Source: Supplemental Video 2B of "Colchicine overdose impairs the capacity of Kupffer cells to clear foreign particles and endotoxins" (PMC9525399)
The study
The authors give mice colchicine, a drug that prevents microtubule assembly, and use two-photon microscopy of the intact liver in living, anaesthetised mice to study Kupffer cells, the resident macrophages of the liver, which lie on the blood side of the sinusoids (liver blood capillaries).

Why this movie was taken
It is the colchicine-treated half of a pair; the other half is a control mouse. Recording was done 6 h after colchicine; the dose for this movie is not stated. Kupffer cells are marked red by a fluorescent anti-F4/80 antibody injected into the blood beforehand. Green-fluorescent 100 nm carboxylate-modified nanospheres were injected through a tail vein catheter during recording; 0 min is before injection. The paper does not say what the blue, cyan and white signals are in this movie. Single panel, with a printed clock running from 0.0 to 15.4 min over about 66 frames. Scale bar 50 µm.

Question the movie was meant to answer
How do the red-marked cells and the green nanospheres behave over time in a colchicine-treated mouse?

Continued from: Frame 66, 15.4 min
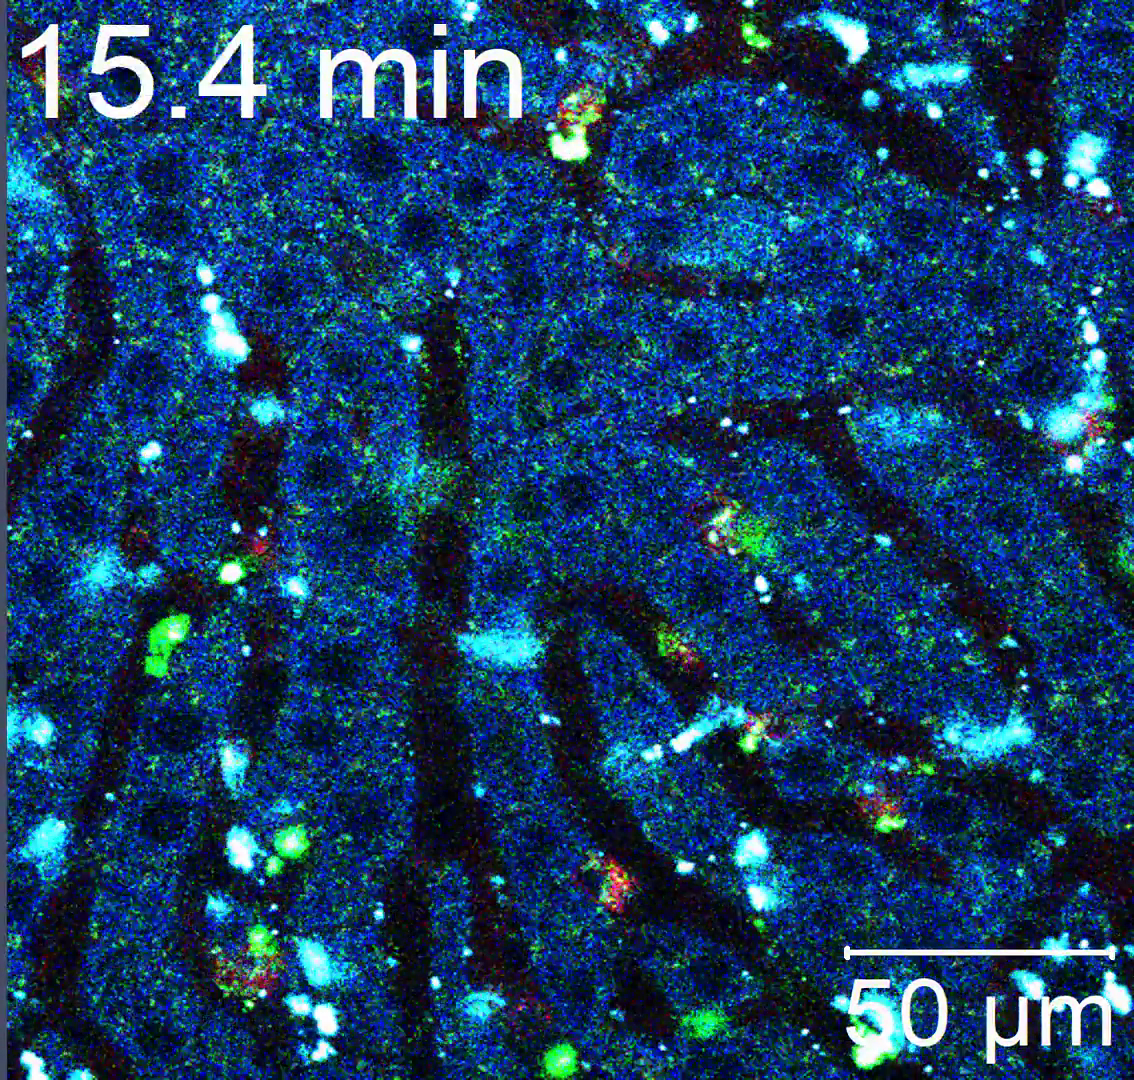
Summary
The liver carries blood through sinusoids between hepatocyte plates, where F4/80-labelled Kupffer cells can catch passing particles. Before injection (0.0–0.3 min) the lumens were empty, and some Kupffer cells already had signal in the nanosphere channel, probably autofluorescence. At about 0.4 min nanospheres arrived through most visible sinusoids within seconds, as fine streaks and soon also as larger, sometimes cell-sized bodies. Streaks fell from roughly 10–20 per frame to a few by 1.0–2.0 min, consistent with clearance from blood, though uptake elsewhere or falling delivery could contribute.

Most early large bodies moved on after seconds to minutes, including one that covered a Kupffer cell at the upper edge until 2.7 min. Small deposits stayed: the lower-right Kupffer cell held one from 0.5 min and the upper cell another from 2.7 min, both to the end. From about 3.7 min a growing number of larger bodies also stayed in sinusoids. Kupffer cells did not crawl, and late changes in their F4/80 signal mostly reflect small depth shifts.

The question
Six hours after colchicine, Kupffer cells were compact, stayed in place and gained nanosphere deposits above baseline within about two minutes. Several kept them to 15.4 min, but the deposits stayed small and mostly did not spread. About a quarter of the F4/80-marked area carried nanosphere signal at 2.0 min and about 40% at 7.4 min, then no more. In the paired control, elongated, branched Kupffer cells reached about 70% at 2 min and nearly 90% by 5 min, and their whole bodies filled. Hepatocytes gained no clear signal here.

The movie answers the descriptive question, and the pair supports impaired loading after colchicine. The authors' caption calls it failure to phagocytose; the frames show binding and retention continuing, so the failure is not of every step. Delivery was not visibly poorer than in the control. The pair is one field in each of two mice, and neither movie can separate surface-bound from engulfed particles or follow lysosomal delivery.

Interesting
1. Several Kupffer cells keep compact deposits at one edge for many minutes, as the lower-right cell does from 0.5 min and the upper cell from 2.7 min, whereas control cells fill. This could be prolonged surface binding, or engulfed cargo that cannot move inward without microtubules. In cultured macrophages microtubule loss spared bead internalisation but delayed phagolysosome maturation (PMC9866147), so the second is possible. Persistence is clear, but the mechanism is a guess. Compare both mice using pH-sensitive spheres, a lysosome marker and three-dimensional imaging.

2. Large nanosphere bodies deform, slip along sinusoids and sometimes show dark round gaps. They could be aggregates, platelet clumps or leukocytes carrying spheres. Bodies as large occur in the control, and the authors' caption to a companion movie speaks of nanoparticle aggregates, so aggregates are likeliest. Their presence is certain; their identity is not. Labelling neutrophils (Ly6G) and platelets (CD41), and sizing the spheres in plasma, would distinguish these.

3. Kupffer cells load unevenly: the upper cell holds a large deposit at 15.4 min, while a lower-central cell with strong F4/80 shows little. Local flow, zonal position or differing capacity could explain this. I am moderately sure, because one optical section may miss deposits. Full-depth stacks with zonation markers and flow measurements would test it.

